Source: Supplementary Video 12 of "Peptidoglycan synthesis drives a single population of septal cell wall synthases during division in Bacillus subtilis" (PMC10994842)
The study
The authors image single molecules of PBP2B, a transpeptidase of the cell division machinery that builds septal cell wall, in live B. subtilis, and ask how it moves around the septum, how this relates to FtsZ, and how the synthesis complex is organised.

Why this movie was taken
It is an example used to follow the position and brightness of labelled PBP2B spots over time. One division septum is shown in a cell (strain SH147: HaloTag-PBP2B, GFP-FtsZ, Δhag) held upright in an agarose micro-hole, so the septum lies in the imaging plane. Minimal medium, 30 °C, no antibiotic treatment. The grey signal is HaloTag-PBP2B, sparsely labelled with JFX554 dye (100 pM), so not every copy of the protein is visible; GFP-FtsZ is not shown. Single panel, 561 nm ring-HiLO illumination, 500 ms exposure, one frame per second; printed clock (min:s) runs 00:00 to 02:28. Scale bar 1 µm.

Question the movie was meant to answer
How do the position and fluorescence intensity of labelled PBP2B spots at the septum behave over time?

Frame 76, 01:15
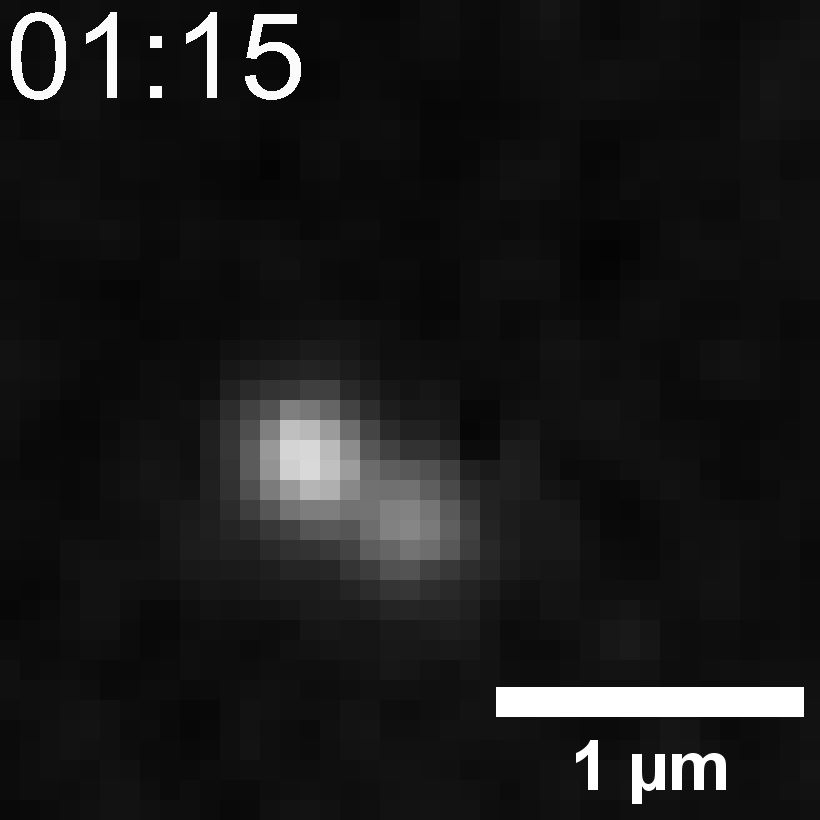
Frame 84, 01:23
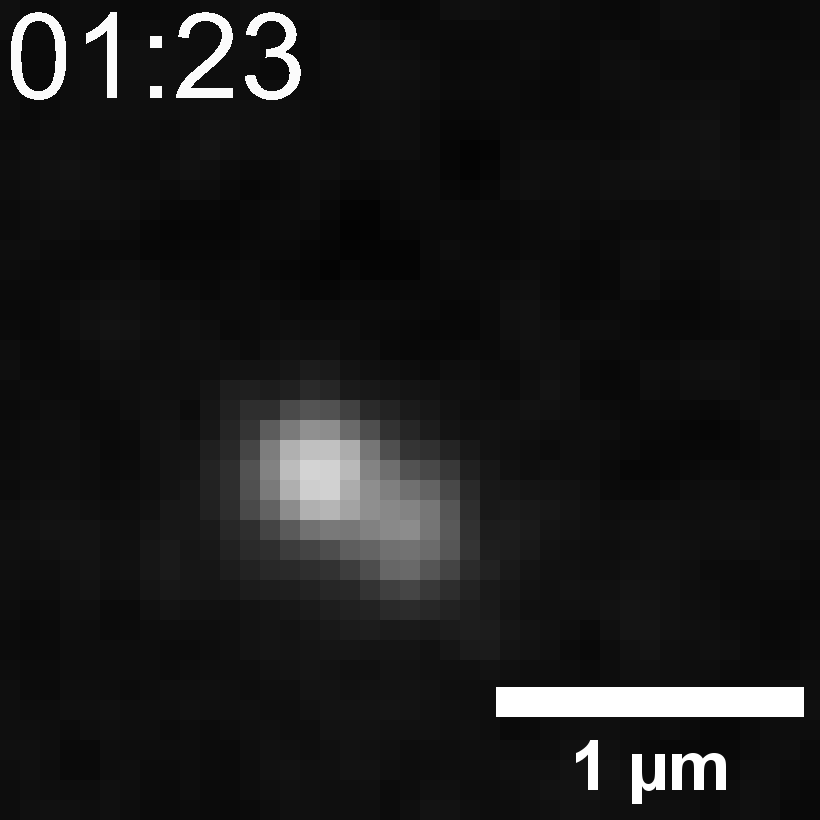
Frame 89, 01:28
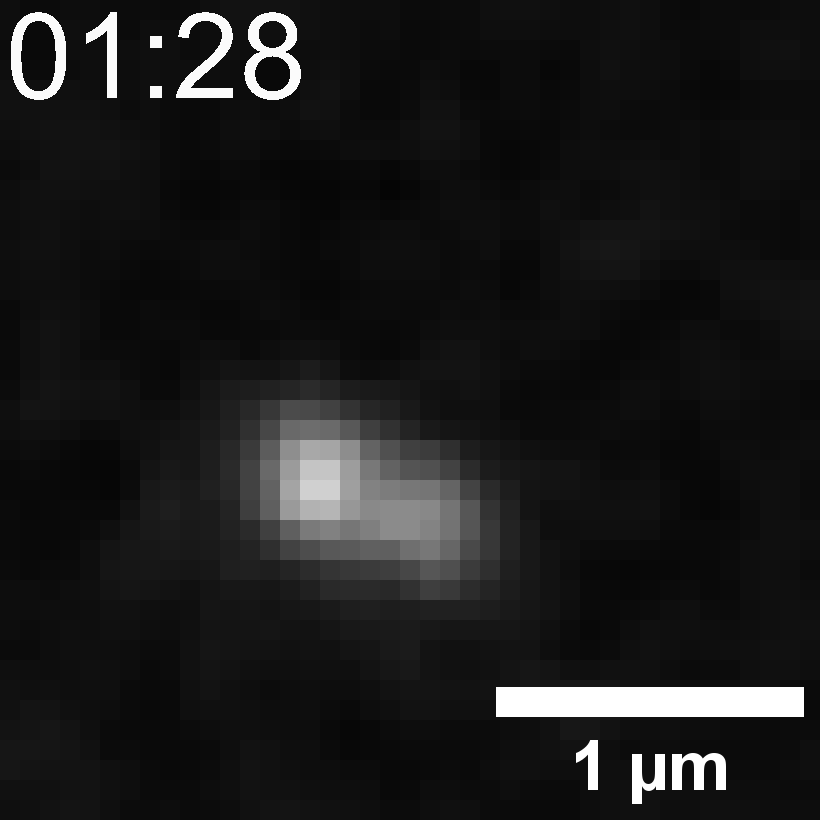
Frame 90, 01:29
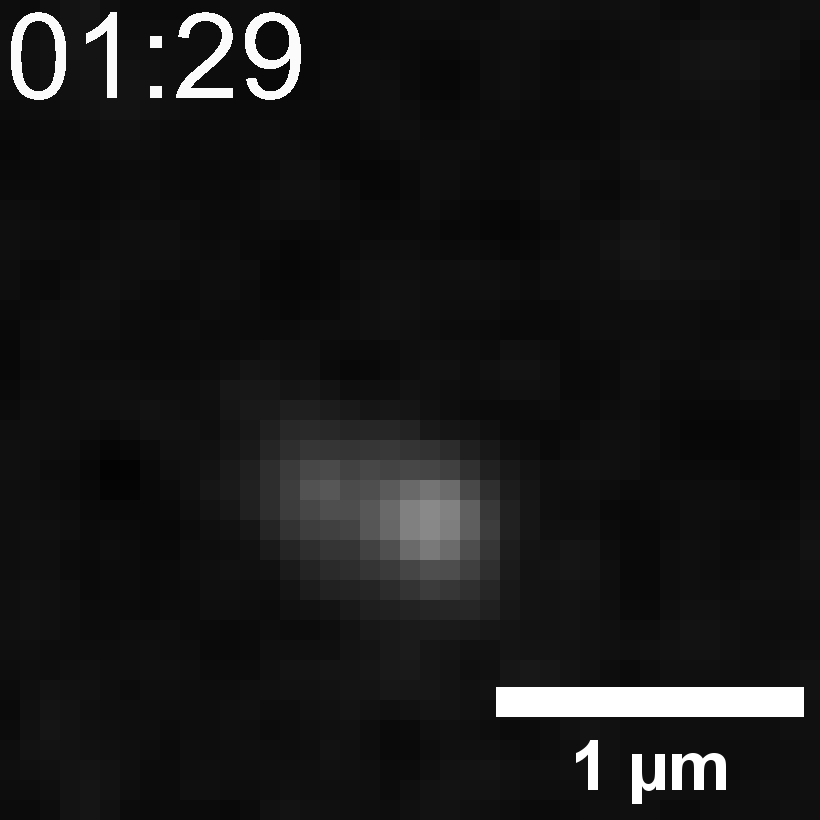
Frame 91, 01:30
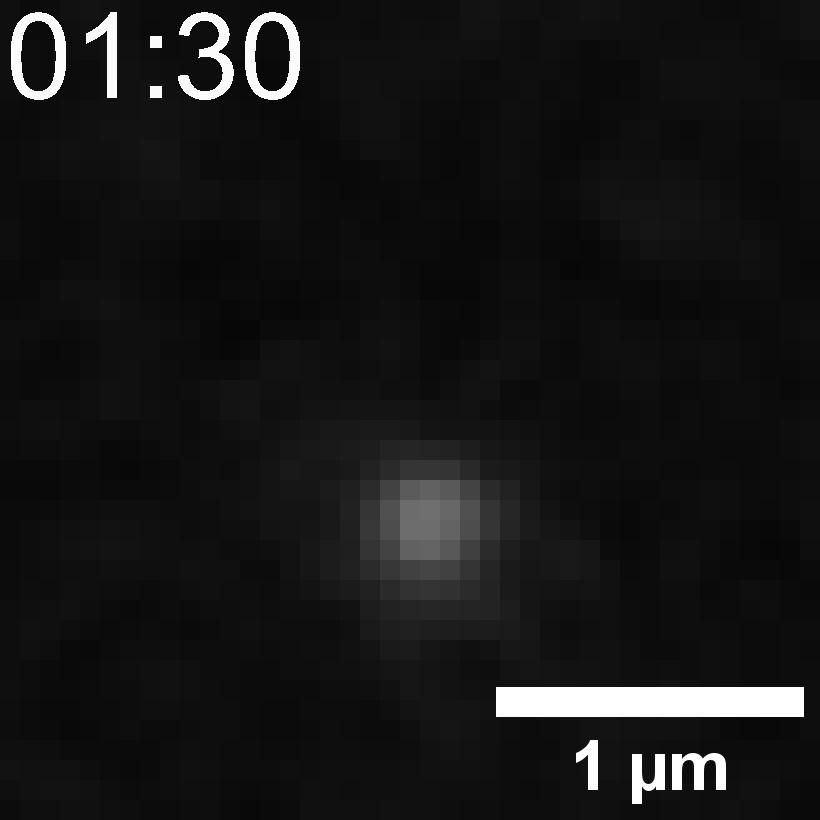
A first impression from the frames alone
A stalled synthase starts moving just as its label doubles. From 01:02 to 01:15 the older spot creeps at only about 1 nm/s. Between 01:14 and 01:15 it doubles in brightness, keeps the raised level, and then advances about 85 nm in 13 s without visibly broadening. Onset of motion and gain of label coincide within the resolution of the movie. One inference is that a second PBP2B joining, or a second synthase unit docking, restarts a paused complex. The cheaper alternative is that only the new copy moves: the blended centre would then travel at half its true speed, implying roughly 13-16 nm/s for the newcomer. A dark dye recovering in an already paired complex, by chance at that moment, is also possible.

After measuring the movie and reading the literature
Synthase spot brightens and restarts; cause untested
In one septum, a nearly motionless spot of a bacterial wall-building enzyme doubles in brightness and starts moving within about 0-3 seconds, but one event cannot show that the brightening caused the move, and the paper already plots this jump and reports that only 3 of 22 such jumps roughly coincide with a speed change.

The test that would decide cause, comparing speeds at many upward steps with random times, cannot be run on the supplied movies. What follows rests on one event in one septum.

That event is real. A PBP2B spot moves for half a minute, nearly stops, doubles from 103 to 207 between frames 75 and 76, and sets off again. Its speed goes from 0.4±0.5 to 6.6±0.3 nm/s, with the break at frame 76.75 (75.0-78.75). The neighbouring spot does not brighten, and simulated spots show that its light creates neither the pause nor the restart. Both speeds are ordinary for this medium (Fig. 2a).

Do the two copies travel together? Simulation confirms that the fit can tell. Frames 84-87 favour one compact moving spot over a fixed copy plus a moving one. Frames 88-89 match neither case, so the pair may be separating just before the signal vanishes at frames 89-91. That goes against a simple 'no broadening' statement.

Did the new copy cause the restart? Against: the neighbour stops and restarts with no brightness step, and this same spot paused with none. Breakpoints are frequent enough that one lies within two seconds of a given step roughly one time in five (rough inference from about four breakpoints). In the paper, 19 of 22 jumps had no matching speed change. For a link: the timing here is tight, and among three drops in other movies one comes with a reversal and one with a possible speed-up. In Movie 2 the reversal precedes the drop by about 2-4 s, which suits a shared cause better than the step driving the motion. These are chosen examples, so they give no rate. Movie 13, the other jump movie, is undecided, because its crowded start gives pre-jump speeds from 0.9±2.5 to 12.7±4.8 nm/s. I withdraw my earlier use of it as a counterexample.

The source paper already plots this jump in Fig. 4c, describes jumps in immobile and processive tracks, and counts 3 of 22 with a speed change while leaving an excess open; a reviewer asked the same question. All that remains is that the figure's single straight line hides a pause and restart (BIC 330 against 290). Elongasome work linking synthase level to pausing makes a trigger plausible but does not test it in the divisome.

I give 0.58 to an unlinked ordinary restart, 0.20 to an arrival-triggered one, 0.15 to a shared cause, 0.05 to a moving newcomer alone and 0.02 to an artefact.

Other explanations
(1) Arrival of a second copy or unit restarts the paused complex, 0.20. For: timing, and the spot centre moves by less than 5 nm at the step, so the copies start within about 10 nm along the ring (inferred). Against: the neighbour restarts without a step; 19 of 22 jumps in the paper lack a speed change. (2) A shared cause, such as a change in local substrate, septum or complex state, makes both step and movement change, 0.15. For: in Movie 2 the reversal comes about 2-4 s BEFORE the drop. Untested here. (3) Only the newcomer moves and the old copy stays, 0.05. The test was validated by simulation: SSE(fixed+mobile) minus SSE(one compact) should be about +1300, +2180, +3910 if the copies move together and -1050, -1780, -3070 if only the newcomer moves (frames 84, 86, 87). Measured: +1600, +2682, +2544, so co-movement is favoured there. Against my reading: in frames 88 and 89, where the test is strongest, I measure -517 and +355 while the two truths predict about +3500/+4400 and -4200/-5400; neither fits, so partial separation just before the signal is lost is possible. Frames 80-82 do not discriminate well. (4) Focus, drift or display, 0.02: the neighbour neither steps nor follows the motion. Dye recovery in an already paired complex explains only the step and is contained in the best reading.

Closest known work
PMC10994842 (source, opened) is nearest: same track plotted, same question counted; what is left is only that this plotted track contains an unmarked pause and restart at its jump. PMC11208587 (opened, passages): B. subtilis elongasomes pause and restart often, pausing is rarer at high RodA, explained by tug-of-war between synthases; population level and a different machine, no single arrivals. PMC10994846 (opened, keyword passages): S. aureus FtsW/PBP1/DivIB processive motion with direction changes; no jump-linked restart in the passages returned. PMC4428075 (title and opening seen only): stoichiometric divisome hypothesis.

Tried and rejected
Withdrawn from my first report: (i) that Movie 13 argues against a triggered restart, because its pre-jump speed is not measurable well enough; (ii) that the two-copy test loses power in frames 88-89, because simulation shows it is strongest there and the data fit neither truth. Two-spot fit with bad starting values redone with bounds. Main-movie kymograph with a wrong centre not used. Script with a syntax error rerun as a check. Crosstalk and whole-cell drift rejected. One automatic Movie 1 track with a 64 nm circle fit not used.

